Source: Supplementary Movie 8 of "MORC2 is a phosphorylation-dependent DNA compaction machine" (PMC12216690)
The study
The authors purify full-length human MORC2, mutants and truncated pieces from insect cells, and study how they bind DNA, hydrolyse ATP and affect the shape of DNA, using structural, biochemical and single-molecule methods.

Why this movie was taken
It belongs to a set of single-molecule fluorescence assays comparing MORC2 versions. There are no cells. Lambda-phage DNA (48.5 kbp), with biotin at both ends, is tethered to a coated glass surface in a flow channel and stained with Sytox Orange (561 nm excitation), so white signal is DNA; the protein is not labelled. Here the protein is MORC2 1–603, an N-terminal piece with the ATPase domain but without the C-terminal domain. In this assay, protein (50 nM in the general protocol) is flowed into the channel during imaging; the injection moment is not marked in the frames supplied. Single panel; the printed clock runs from 00:00 to 04:44 (apparently min:s). Scale bar 1 µm.

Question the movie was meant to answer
Does the distribution of fluorescence along the tethered DNA change over time with this MORC2 fragment, and if so, how, when and where?

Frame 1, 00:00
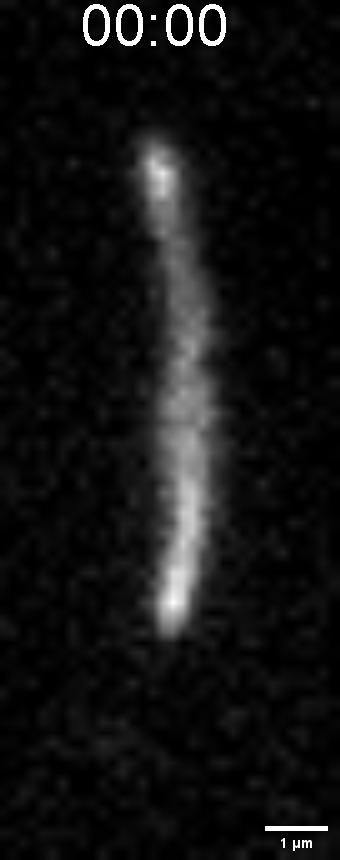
A single lambda DNA molecule is held by its two biotinylated ends with slack between them, so thermal motion and any bound protein can redistribute its length. The ends lie about 8 µm apart, roughly half the 16.5 µm contour of unstained lambda DNA, and Sytox Orange intercalation would lengthen the molecule further. A protein that bridges or gathers DNA could therefore draw slack into a compact spot, visible as rising local Sytox signal while the rest of the molecule thins and straightens.

From other work, MORC2 is a GHKL-type ATPase that acts with the HUSH complex in gene silencing; ATP binding brings two N-terminal ATPase modules together as a dimer. MORC2 1–603 retains that module but lacks the C-terminal domain, so the experiment asks whether the N-terminal part can reshape DNA by itself. The protein is unlabelled, so its binding can only be inferred from the DNA.

At 00:00 the DNA looks extended and uncompacted: signal is continuous, the middle is broad and gently bowed, and no isolated cluster stands out. The brighter ends probably reflect restricted motion near the anchors. The lower half is about 1.6 times brighter than the upper; the empty glass beside it is slightly brighter too, so uneven lighting of the field probably contributes more than uneven slack. This is a starting reference, though the frame cannot establish whether protein has arrived.

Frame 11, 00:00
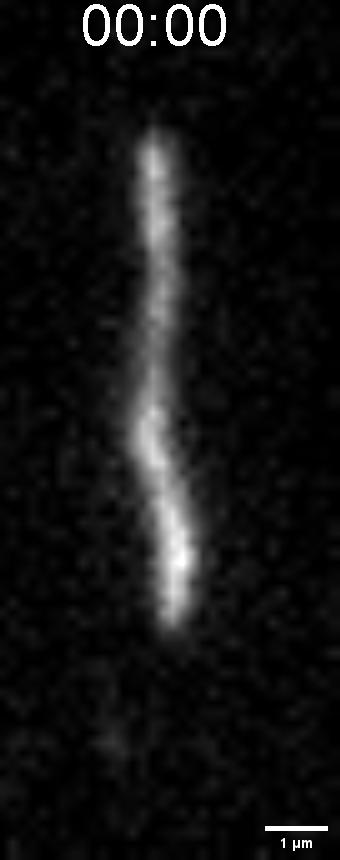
The DNA is still behaving as a slack, uncompacted polymer, and thermal motion is reshaping it between two fixed ends. In less than one second of clock time, its single broad bow gives way to a shallow S with a bend just below the middle, while the tether points barely move. Known relaxation times for lambda-length DNA are a fraction of a second to about a second, so solvent collisions alone can explain this speed.

Sytox-rich patches form and shift along the molecule as the contour bunches or tilts, but none stays put and gathers signal from its neighbours, as a protein-held cluster should. The bright spot at the upper end has spread out, so it was more likely a passing fluctuation than the anchor effect I suggested. The lower half stays brighter, as expected if that part of the field is better lit. This flexibility does not exclude bound MORC2 1–603; it shows only that nothing has visibly locked the DNA together.

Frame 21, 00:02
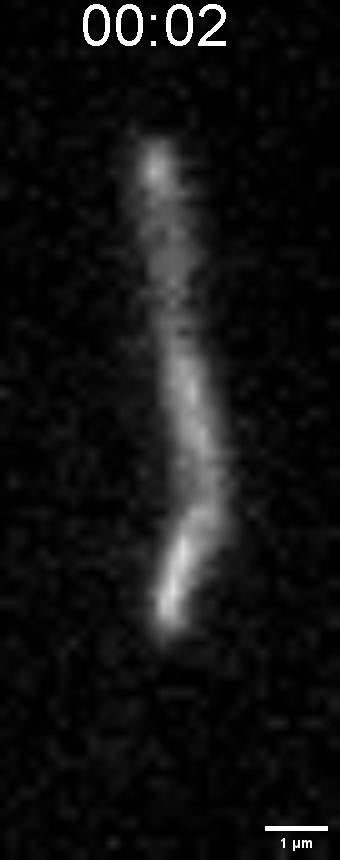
Thermal motion still governs the DNA, and nothing has yet pinned its slack. Within about two seconds, the bend below the middle relaxes, a different bend appears briefly in the upper half, the molecule nearly straightens, and the lower third then swings about 0.7 µm to the opposite side. Because these bends change side and position, they are unlikely to mark stable protein-induced kinks. A steady sideways flow is also a poor explanation, since it should hold the DNA bowed in one direction.

Sytox signal in the middle rises and falls with these shapes, while the stretch beside the lower tether stays brightest. Free slack should even out within about a second, so this lasting imbalance fits uneven lighting, with restricted motion near the anchor adding to it, better than flow along the DNA or sticking to the glass. The DNA sways almost equally in its upper and lower halves, as it should when no flow pulls on it. That bright stretch does not progressively gain signal, so there is no evidence yet of compaction by MORC2 1–603.

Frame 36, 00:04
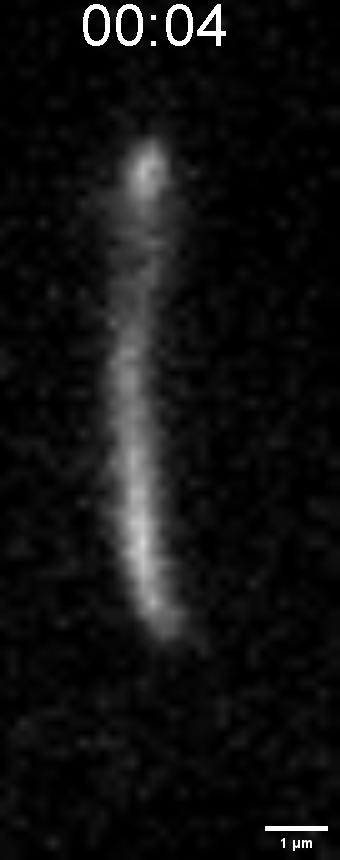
The DNA remains freely flexible, and its middle passes through a spell of larger or faster motion before settling. By 00:03 the middle has become wide and faint while both ends stay sharp and bright; by 00:04 it is a narrow line again, bowed the opposite way, with the former lower bend displaced about 1.1 µm. Slack DNA far from its anchors can swing most freely, so its Sytox signal probably smeared within each exposure or left focus. The quick recovery argues against DNA loss or protein-held condensation at the ends.

Both ends brightening together favours restricted motion near the anchors, so I dismissed that explanation for the upper end too soon. The lower stretch reverses its tilt about its tether, which argues against extensive sticking to the glass. A brighter lower half returns at 00:04, as in the earlier frames, and no lasting MORC2 1–603-dependent cluster is visible.

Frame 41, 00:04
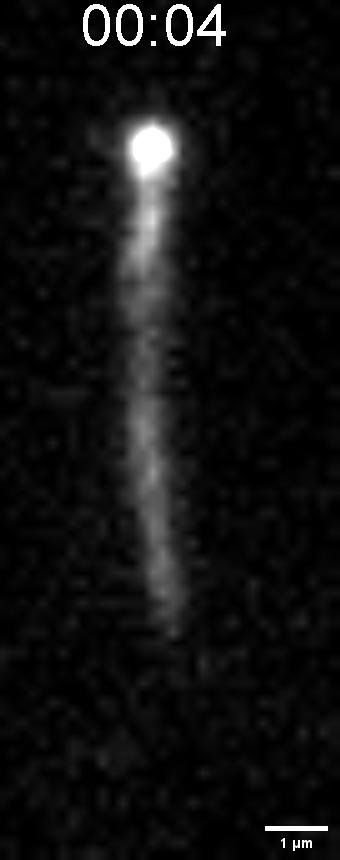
The DNA's upper end abruptly acquires a compact, intensely Sytox-bright body, probably because liquid has begun to flow along the molecule and sweeps its slack to the downstream anchor. Within the same clock second, a modest patch at that tether becomes a saturated spot about 0.7 µm across, while a continuous strand still reaches the lower tether. The rest of the strand loses about a quarter of its signal as the end gains at least as much, so the body is more likely this molecule's own contour than a stained particle arriving.

Such a jump within about half a second is too sudden for compaction by MORC2 1–603, which would be expected to grow progressively. In companion recordings with wild-type MORC2, the S87A mutant and the C-terminal fragment, DNA piles up at the same end within the first few seconds, whichever protein is used, which supports flow at injection as the common cause. Flow itself is inferred, since nothing here marks the injection. Persistence after flow stops would favour protein-held DNA; prompt release would favour flow alone.

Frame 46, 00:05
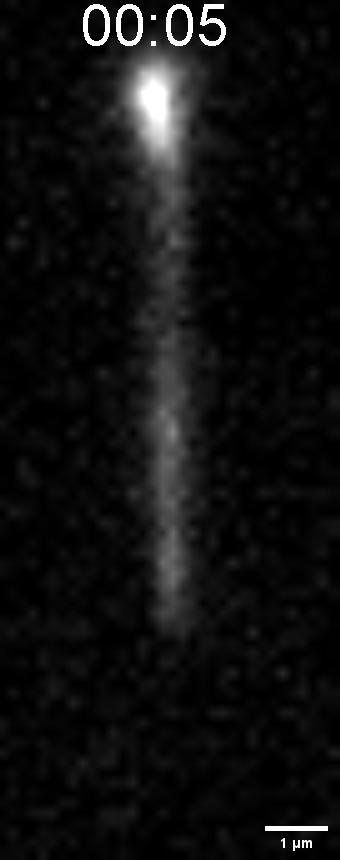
The DNA's bright end is shifting outward, behaving more like slack swept by flow than a locked, protein-compacted knot. In about a second, the round, saturated body becomes a smaller bright core with a tapering tail, and its centre moves about 0.8 µm past where the upper tether seemed to be. The lower end stays put, while the strand between becomes straighter and dimmer and has now lost about half the signal it had at 00:04.

Axial flow toward the upper end explains these changes together: it would pull the strand taut and sweep slack past the downstream anchor, where a folded-back loop doubles the Sytox signal. This is probably the start of injection, though no marker in the movie shows it. A stained particle leaving the tether is a poor fit, because the signal gained at the end matches the loss from the strand and the tail is continuous with it. If flow is the cause, relaxation should follow when it stops, whereas MORC2 1–603-held DNA should stay compact.

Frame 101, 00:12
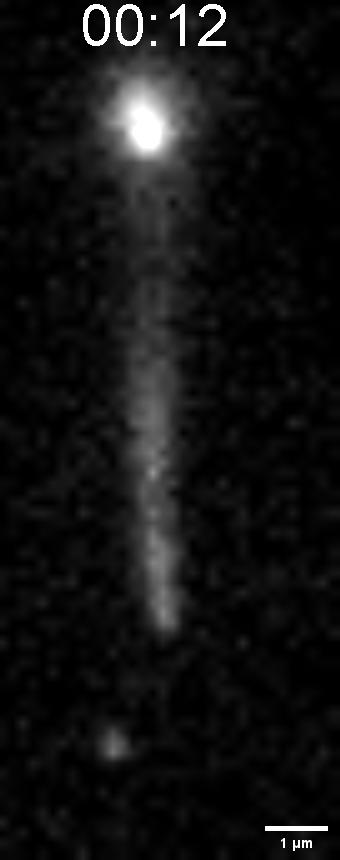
The DNA keeps its slack gathered at the upper end for about seven seconds, as steady flow along the molecule would make it do, and the gathered body stays loose rather than settling into a rigid knot. It returns inward to the upper tether by 00:06 as a round, saturated spot, then wobbles by about half a micrometre, spreads into a dimmer, mottled patch at 00:11 and condenses again by 00:12. A folded-back loop tumbling past its anchor, moving in and out of focus, would fit.

The strand's own motion supports flow: its sideways sway, almost equal in both halves before 00:04, now falls to about 0.06 µm near the lower tether and is larger nearer the body. That is expected when the upstream end carries the most tension. The faint stretch below the body lies in the dimmer part of the field and need not mean lost DNA. The end body holds close to half of the total signal throughout, without growing, so nothing here requires bridging by MORC2 1–603.

A separate stained speck beyond the lower tether, barely detectable at the start, is clear by 00:06 and stays still, probably stuck to the glass.

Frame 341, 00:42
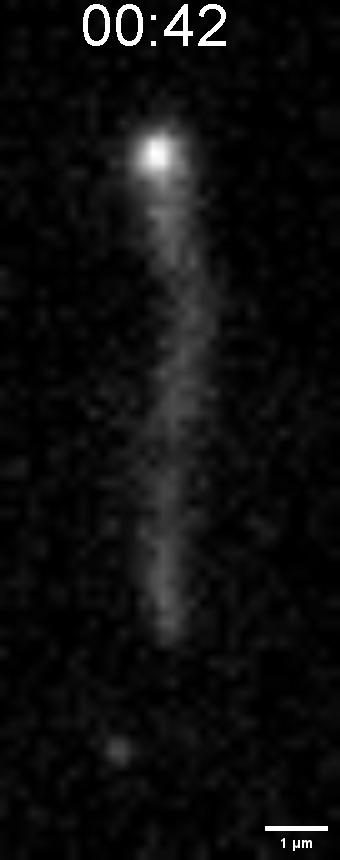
Flow probably keeps the DNA's slack pooled at the upper end for another 30 seconds, and the pool does not grow at the strand's expense, as compaction by MORC2 1–603 should make it do. It holds 40–50% of the detected signal throughout. It wobbles, blurs at 00:16, briefly becomes two-lobed at 00:27, then ends as a smaller, barely saturated spot about 0.3 µm closer to the lower tether. At 00:18 another diffuse stained body crosses beyond the lower tether and is gone within about half a second, consistent with liquid moving fast through the channel.

The strand, pool and separate stuck speck all dim, mostly between about 00:15 and 00:25. Loss of Sytox as the injected solution arrives fits that timing, though bleaching may contribute and bound protein could also displace dye. The strand still tilts and bows to either side, mostly in its upper, downstream part, so some slack remains there. MORC2 1–603 may be reaching the DNA by now, but the pool gives no sign that protein holds it, and the rest of the molecule shows no spreading compaction.

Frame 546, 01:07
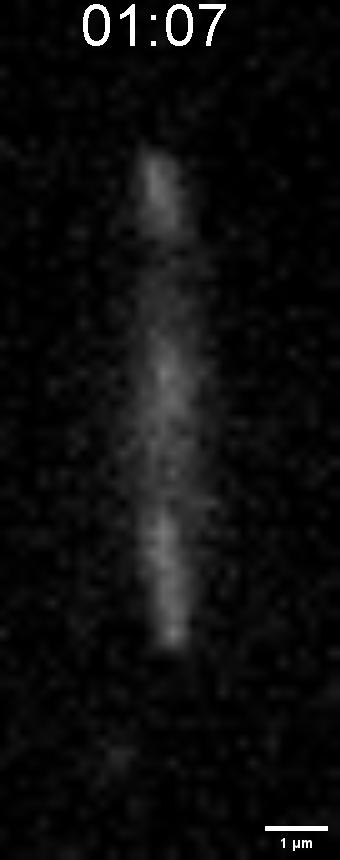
The DNA loses its dense body and returns to an open, slack chain, probably because the flow stops, so whatever gathered the contour at the upper end was reversible. The body fluctuates but stays compact until about 01:03. Its share of the signal then falls from over 40% to about 10% within two to three seconds, while the strand gains more than half again; by 01:07 only a dim, elongated end remains. Both tethers still hold and the middle becomes broader. The matching gain and loss show DNA flowing back into the strand and argue against departure of a foreign aggregate.

The molecule's sideways motion becomes almost equal in both halves again, as it was before 00:04, which is what removing an axial pull should do. With the S87A mutant and the C-terminal fragment, the end pool also lasts from about 00:04 to 01:00–01:02, so a timed injection is the likeliest cause. With wild-type MORC2, by contrast, the pool leaves the end at about 00:33 and gathers into a compact spot within the strand. Here MORC2 1–603 does not hold the released slack, although weak bridges that opened with it cannot be excluded.

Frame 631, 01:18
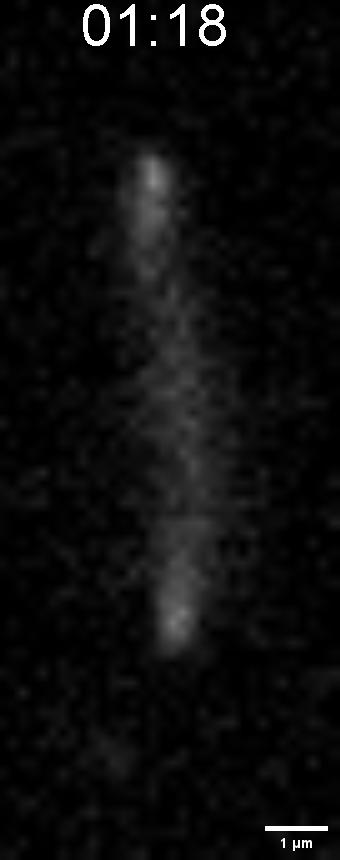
The DNA stays an open, freely fluctuating chain, so the release of its dense upper body looks complete and has not reversed in 11 seconds. The upper end was still somewhat bright at 01:07, but by 01:14 it is among the dimmest stretches of the molecule, which argues against a leftover protein-held knot at that tether.

Thermal motion again explains the shapes. The middle smears into a faint, wide haze at 01:11, sharpens into a line by 01:13, bends about 0.6 µm sideways in its upper third at 01:14, straightens by 01:16 and blurs again at 01:18. The Sytox-bright patch at that bend disappears with it, so it was probably contour tilting or bunching rather than a bridge. The strand as a whole keeps the signal it regained at 01:03–01:07, as expected if the released slack has spread back along it.

If injection is over, MORC2 1–603 is probably present, yet any binding leaves the slack mobile and shows no sign of compaction.

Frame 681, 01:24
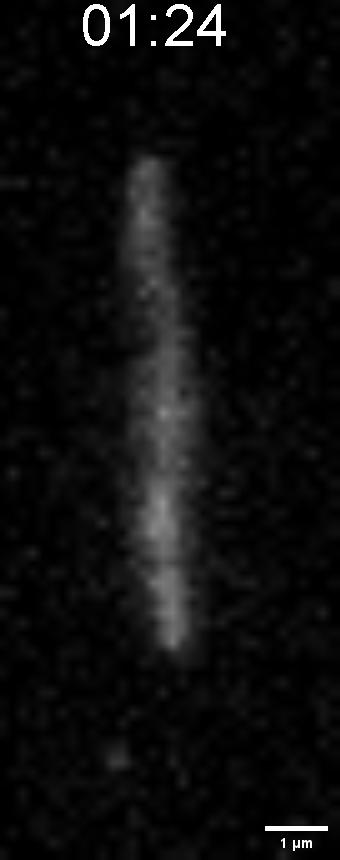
The DNA is still an open, thermally agitated chain, and any MORC2 1–603 bound to it is not holding its contour in place. At 01:19 a compact Sytox-rich patch about 0.6 µm across appears at the lower tether, beside a sideways bulge in the strand. By 01:20 it has spread into an ordinary tapering end, as expected if slack briefly folded back near the anchor. The middle smears at 01:21 and 01:23 while the ends stay sharper, then narrows into a line at 01:24. A modestly brighter stretch about 2 µm above the lower tether is new in that frame, so it needs to persist before it could count as a cluster.

This short-lived bunching is a useful contrast: the upper body lasted about a minute, too long for thermal folding alone, and flow along the DNA is the likeliest thing that sustained it. The separate speck remains faintly in place and is no longer fading, so the dimming during that minute was not simply steady bleaching.

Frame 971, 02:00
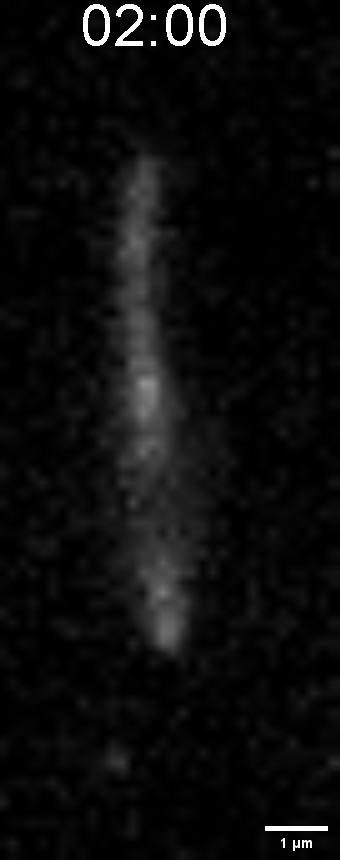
The DNA remains an open, freely mobile chain for another 36 seconds, and no dense body like the earlier one returns at the upper tether. Its ends stay about 8 µm apart. Between them, the strand bows broadly to one side at 01:30, is nearly straight at 01:36, blurs across the middle at 01:42 and bends to the opposite side by 01:54. At 02:00 the haze lies in the lower half, between sharper segments. Thermal motion of slack explains these changes of shape, side and focus.

The stretch that brightened at 01:24 has a possible counterpart slightly lower at 01:30, but not at 01:36, so it was not a lasting cluster. A brighter mid-strand patch at 01:54 lies near a dimmer one at 02:00, displaced sideways by about 0.5 µm. Both sit where the strand enters the better-lit lower part of the field, so two chance bunches are likelier than a weak contact travelling with the strand.

MORC2 1–603 may still bind here, but it is not progressively gathering DNA.

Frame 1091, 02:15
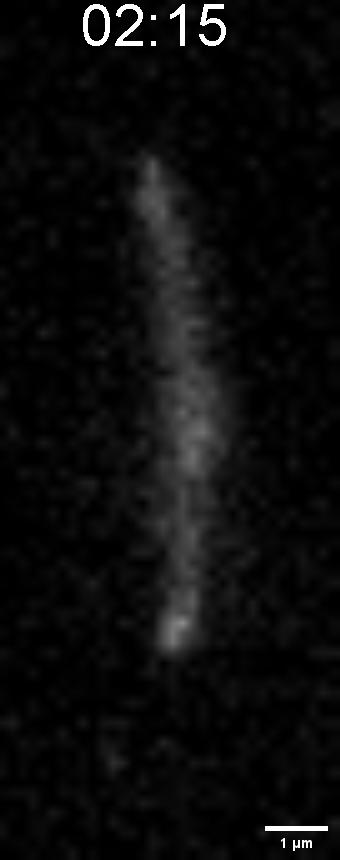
The DNA still exchanges slack freely along its length, so any bound MORC2 1–603 is not locking the contour into domains. The clearest test comes at 02:08, when the lower half turns bright and narrow while the stretch just above the middle thins and bends sharply. Gathering by a protein could begin this way, but by 02:10 the contrast has largely gone and the middle is a broad haze. Thermal bunching, helped by part of the strand leaving focus, explains this better than stable bridging.

The mid-strand patch seen at 02:00 is not traceable through 02:05–02:13, and the one at 02:15 lies about 1 µm lower and 0.7 µm to the side. This makes the travelling contact I suggested less likely than separate chance bunches.

The lower tether keeps a modest Sytox-rich tip in most frames, without clear growth, as expected for restricted motion near an anchor. The tip's tilt reverses by 02:15, so this end still pivots.

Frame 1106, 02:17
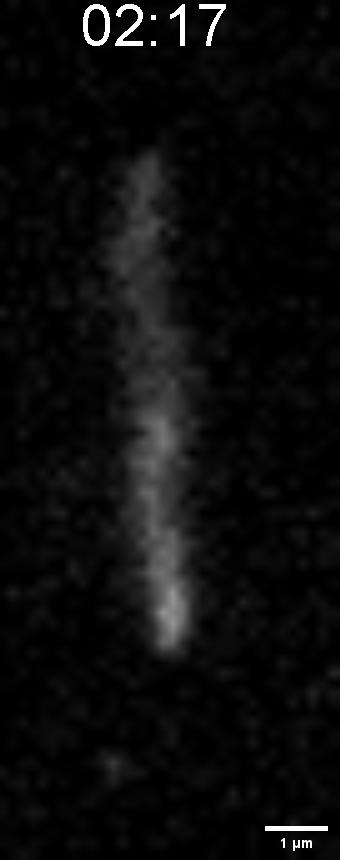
The DNA is still a freely fluctuating chain, and this interval gives a clear view of how quickly its slack moves and evens out. At 02:16 a stretch about 1.5–2.5 µm below the upper tether almost vanishes while the lower two-thirds becomes broad and bright, which could pass for gathering or even a break. Within the same clock second that stretch reappears and the strand just below it lies about 1 µm to the other side, so the DNA was intact and probably blurred by fast motion or out of focus.

By 02:17 the molecule is briefly a narrow, gentle S with nearly even Sytox signal from end to end, as expected if no bridge holds a lasting surplus of contour. Its upper half then widens and dims again while the lower half brightens. The Sytox-rich tip at the lower tether also fades and returns, so it is less constant than I implied. MORC2 1–603 may be bound, but no compaction is visible.

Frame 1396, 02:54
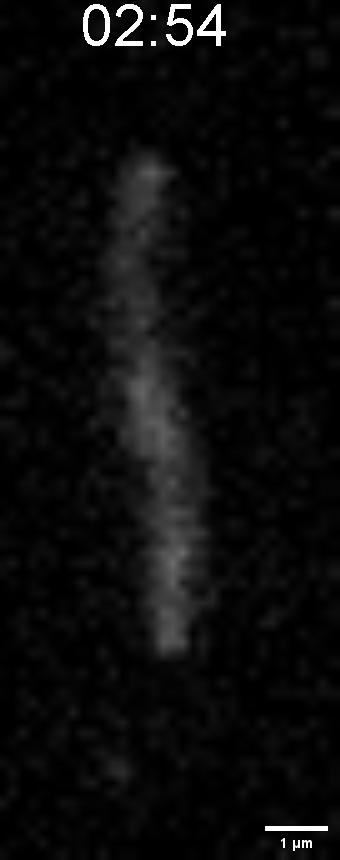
The DNA remains an open, thermally driven chain for another 37 seconds, with its ends still about 8 µm apart and no lasting pool of contour. It forms similar gentle S shapes at 02:29, 02:35 and 02:54, but at 02:41 its upper half lies about 1 µm to the other side. The repeated S is therefore a preferred or chance shape, not one fixed by protein.

A Sytox-rich patch about 3.5 µm above the lower tether, seen at 02:17, has a counterpart at 02:29 and a weaker one at 02:54. It lies just inside the better-lit lower part of the field, which would make ordinary bunching stand out there. The middle also disperses into haze at 02:23 and 02:48 with no compact spot inside it, so brief bunching or tilting fits better than a recurring contact.

The lower tip is bright at 02:23 and 02:41 but ordinary by 02:54, consistent with slack briefly folding beside the anchor. MORC2 1–603 could bind without leaving a mark here; what is missing is progressive gathering.

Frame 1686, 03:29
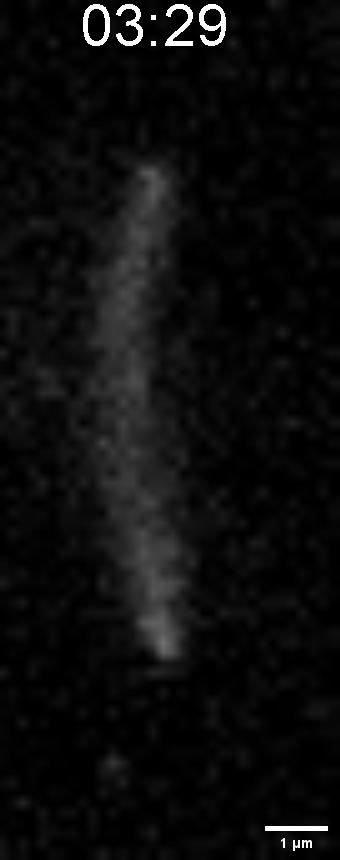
The DNA stays a mobile, uncompacted chain for another 35 seconds, and its slack middle repeatedly swings out of clear view and returns. At 03:00 and 03:12 the centre is only a faint haze between brighter end segments, which could pass for contour gathered at both tethers. By 03:18 the middle and lower half form a narrow, bright line, so the DNA was not lost, and motion blur or defocus explains the haze better than protein-held end clusters. Haze returns at 03:24, then a gentle, fairly even bow at 03:29.

The lower segment swings about 0.8 µm sideways between 03:00 and 03:06, so it still pivots about its anchor. Its brightest patch at 03:06 lies about 2 µm above the lower tether, and no distinct patch remains at 3.5 µm by 03:29, which further weakens the recurring contact I considered. Any bound MORC2 1–603 still produces no sustained gathering.

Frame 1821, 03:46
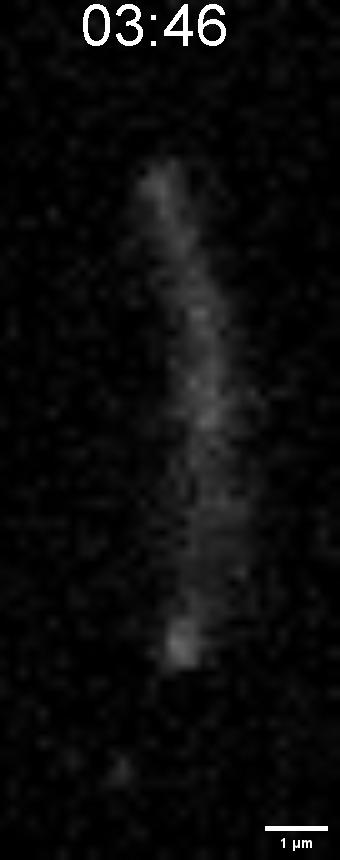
The tethered DNA remains an open, fluctuating chain, while a second stained body probably drifts past it through the solution. A diffuse glow comes into view beside the middle at 03:30–03:31, lies beside the upper third at 03:32–03:33, overlaps the strand as a haze about 2 µm wide at 03:34–03:35, and leaves a faint trace on the other side at 03:37–03:38. An out-of-focus free DNA molecule, carried by diffusion or weak flow, fits this passage better than swelling of the tethered strand. Its seven or eight seconds in view suggest that the liquid is now nearly still; the body glimpsed at 00:18 crossed in about half a second.

It leaves no lasting deposit: the strand forms a narrow S by 03:41, then swings until its middle lies about 1.3 µm across from its position at 03:29. Faint patches near 3.7–3.9 µm above the lower tether at 03:41 and 03:46 have no clear counterpart at 03:44, so a stable MORC2 1–603 bridge is unsupported.

This visitor never joins the strand, so it gives no support for captured DNA as the earlier upper-end body, whose signal came from the tethered molecule itself.

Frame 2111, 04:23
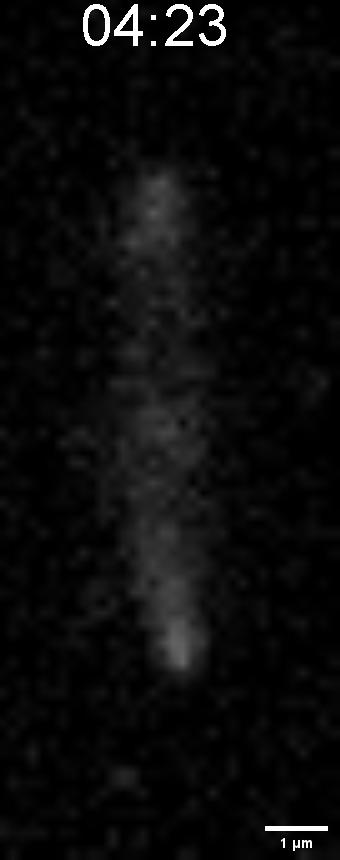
The DNA remains an open, thermally driven chain more than four minutes into the recording, with both tethers intact and no progressive gathering. Its upper third bows to one side at 03:58 and lies about 1 µm across on the other side by 04:04. The middle is broad and hazy from 04:10 to 04:23, as expected for slack moving during each exposure or leaving focus.

A diffuse brightening about 3.4–4 µm above the lower tether appears at 03:52, 03:58, 04:17 and 04:23. It lies where the strand enters the better-lit part of the field, and that boundary stays in place while the molecule drifts past it, so lighting is a better reason for the recurrence than a contact at a fixed DNA site. At 04:10 no patch stands out, and none becomes compact, so mobile slack fits better than a stable MORC2 1–603 bridge.

The lower tip stays relatively bright throughout, more consistently than I suggested at 02:17, but it does not grow. Restricted motion at the anchor is enough to explain it, although a little locally held contour cannot be excluded.

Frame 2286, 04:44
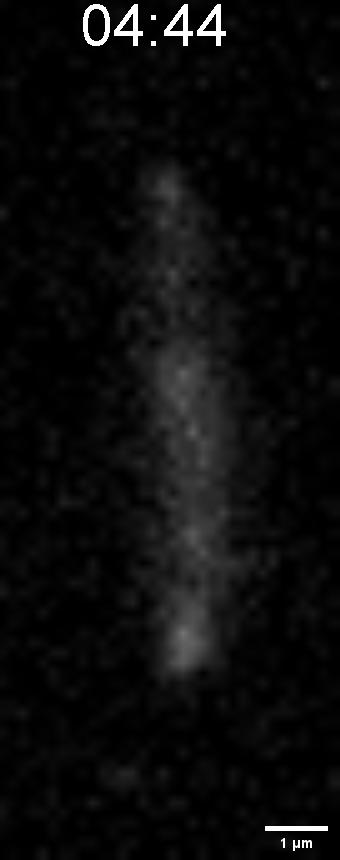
The DNA ends the recording as it began, an open, slack chain held at both tethers about 8 µm apart, so MORC2 1–603 has produced no lasting compaction here. Thermal motion smears its middle into haze at 04:26, 04:34 and 04:37, yet the strand is narrow at 04:30 and again at 04:44, when its centre lies about 0.8 µm to the other side.

The recurring brightening about 3.6 µm above the lower tether is clearest at 04:30 but gone by 04:37, and the patch at 04:44 lies about 1 µm higher. Passing bunches, seen best in the better-lit part of the field, explain this more simply than a fixed bridge. The lower tip stays bright without growing.

The only large redistribution, the upper-end body of about 00:04–01:03, reversed within seconds and is best explained by slack pooled by flow. In bulk assays this fragment binds DNA weakly, with an apparent Kd of about 450 nM, and the stronger DNA-binding region lies in the C-terminal part it lacks (PMC11879086). At the general protocol's 50 nM, sparse binding is therefore a plausible reason for the mobile DNA, but this movie alone cannot show it. Low signal late in the recording could also hide very small clusters.

